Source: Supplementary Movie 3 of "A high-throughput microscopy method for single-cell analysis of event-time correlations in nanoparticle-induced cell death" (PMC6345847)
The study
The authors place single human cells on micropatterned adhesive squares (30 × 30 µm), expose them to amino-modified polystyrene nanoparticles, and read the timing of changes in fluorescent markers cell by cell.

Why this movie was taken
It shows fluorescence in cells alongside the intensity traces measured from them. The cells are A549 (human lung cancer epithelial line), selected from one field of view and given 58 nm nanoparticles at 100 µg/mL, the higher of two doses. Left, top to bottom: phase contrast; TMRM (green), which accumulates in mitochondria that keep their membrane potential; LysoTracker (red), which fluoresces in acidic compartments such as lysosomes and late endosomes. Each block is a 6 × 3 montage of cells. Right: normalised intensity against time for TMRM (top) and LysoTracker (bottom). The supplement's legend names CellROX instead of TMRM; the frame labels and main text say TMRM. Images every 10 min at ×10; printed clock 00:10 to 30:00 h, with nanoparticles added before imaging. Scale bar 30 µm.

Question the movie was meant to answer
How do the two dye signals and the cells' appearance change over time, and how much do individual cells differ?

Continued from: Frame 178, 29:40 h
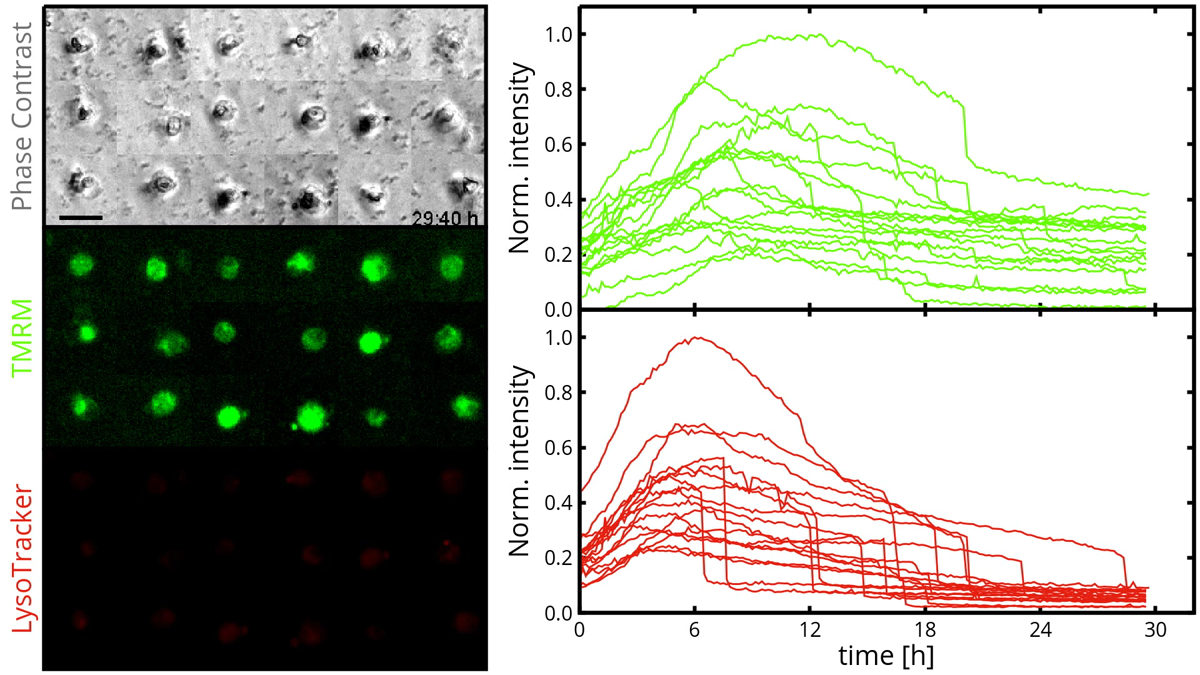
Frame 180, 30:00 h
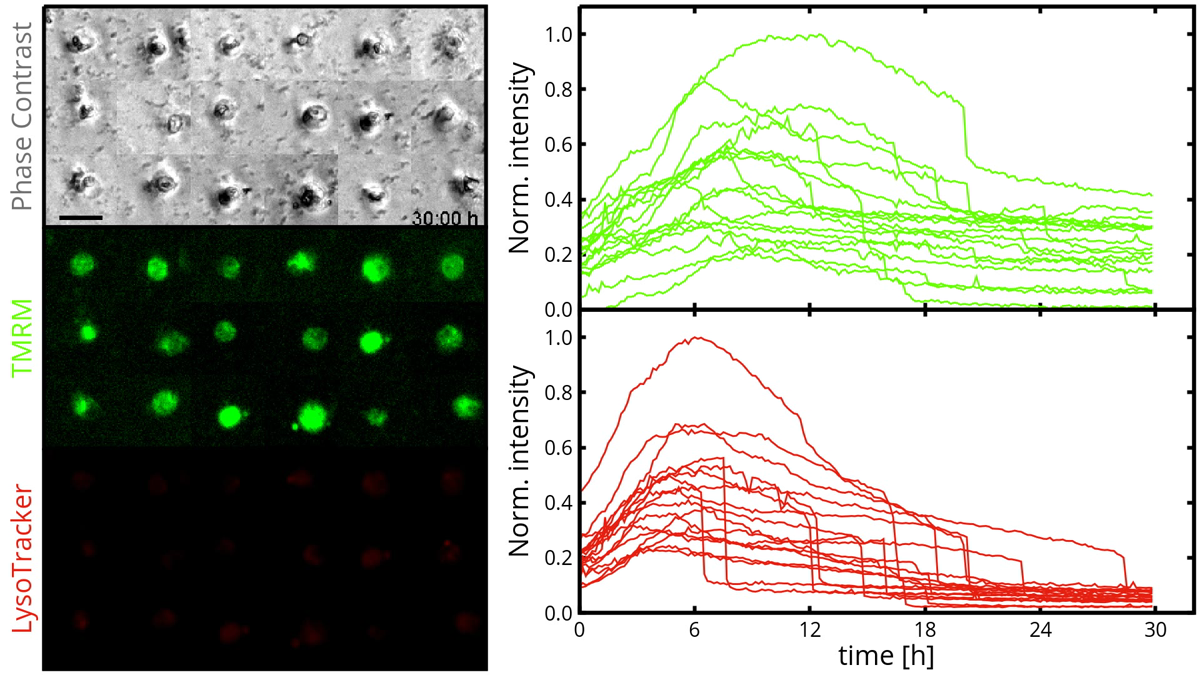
The A549 cells show no further response between 29:40 and 30:00 h: all 17 remain collapsed at their adhesive sites and none regains a sharp outline or LysoTracker signal, as expected if death is irreversible. LysoTracker traces end below about 0.1, so acid retention is essentially lost. TMRM still spans roughly 0.01 to 0.42, probably reflecting how much dye each dead cell has bound rather than mitochondrial voltage. The bottom row's fourth cell keeps its late TMRM gain; no trace shows a comparable sustained rise, and none shows its earlier collapse either, so this cell is probably not among those plotted.

Across the movie, LysoTracker mostly peaks around 4–7 h and TMRM later, around 6–13 h. In all but the first montage cell to die, LysoTracker had fallen to about three quarters or less of its peak before the collapse, while TMRM was usually better preserved. This order fits lysosomal damage preceding mitochondrial failure, but without untreated cells, dye loading and bleaching remain alternatives. The cell-free TMRM haze also fades steadily to about a sixth of its starting level, so part of any slow TMRM loss may come from the dye itself.

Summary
In A549 cells, mitochondria retain TMRM by voltage and lysosomes retain LysoTracker by acidity. From 00:10 h, with nanoparticles already present, all 17 cells (18 panels; one cell appears twice) held both dyes, and both signals rose as many cells formed ragged, bleb-like edges and then rounded up. LysoTracker mostly peaked at 4–7 h and TMRM at about 6–13 h. LysoTracker then declined slowly in most cells, punctuated by abrupt single-cell falls from about 6.5 to 28.5 h. In the montage, the abrupt fall comes within about one 10 min frame of the cell losing its refractile outline in nearly every case, which suggests membrane rupture. Nine cells were intact at 18:10, four at 22:00 and one at 25:50; the last collapsed by 28:40. TMRM often stepped down at the same time, but only partly, leaving residual signal.

The sequence fits lysosomes weakening first, then mitochondria and plasma membrane failing together. Lysosomal damage before mitochondrial damage is known from other work with these particles (PMC5936715) and is not proven here: dye loading and bleaching could shape the slow changes, and lysis itself would abolish lysosomal acidity.

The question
The movie answers this clearly as description, but only partly as mechanism. Both dyes rise (00:10–06:40), LysoTracker turns over before TMRM in most cells, and LysoTracker finally falls below about 0.1 while TMRM ends between about 0.01 and 0.42 (30:00). Cells round up, some swell, and all collapse. They differ greatly: peak LysoTracker spans about 0.2 to 1.0, and collapse times in the montage run from 07:50 to 28:40 under one dose, with a median near 18:20.

Order within a cell is partly visible, because the montage shows both dyes for each cell. One cell kept its outline and TMRM for more than an hour after losing most of its remaining LysoTracker (21:00–24:30), and the brightest cell lost about 70% of its LysoTracker but only about a quarter of its TMRM before collapsing near 20 h. The last step stays unresolved, because 10 min sampling merges the final events. Traces and panels do not match one to one: the 6.5 h fall has no panel, and two collapses (14:10 and 25:00) have no trace. Untreated cells are missing, and the cells were selected, so the spread may not represent the population.

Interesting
1. Several cells, including the last survivor (25:50), swell into clear balls before collapsing, some widening by nearly a fifth. This suggests water entry and a lytic end. In other work these particles drive A549 cells into apoptosis (PMC4169620), while other cationic carriers make A549 swell and rupture by impairing the sodium pump (PMC4650577); apoptosis ending in secondary lysis is also possible. Confidence is moderate, since at least two cells did not widen. Test with a membrane-impermeant DNA dye, annexin V, osmotic protectants, sodium imaging and caspase inhibitors.

2. Collapsed cells keep TMRM signal for hours, and one brightens by about a quarter more than ten hours after collapse (25:50–29:40). I am fairly sure this does not report mitochondrial voltage; it could be bound dye, nanoparticle-associated dye, or CellROX if the legend is right. Test by adding an uncoupler such as FCCP before and after collapse, and by imaging particles without dye.

3. LysoTracker loss has a slow phase that cells survive and a sudden phase that coincides with loss of the outline, so the sudden phase probably reports cell lysis more than a separate lysosomal rupture. In the study's lower-dose movie (25 µg/mL), LysoTracker fades at different times in neighbouring cells that keep their outlines for many hours, which supports separable lysosomal loss and argues against uniform bleaching as the whole cause. Confidence is moderate. Test with untreated controls, ratiometric pH probes, galectin-3 reporters of lysosomal rupture and one-minute imaging.

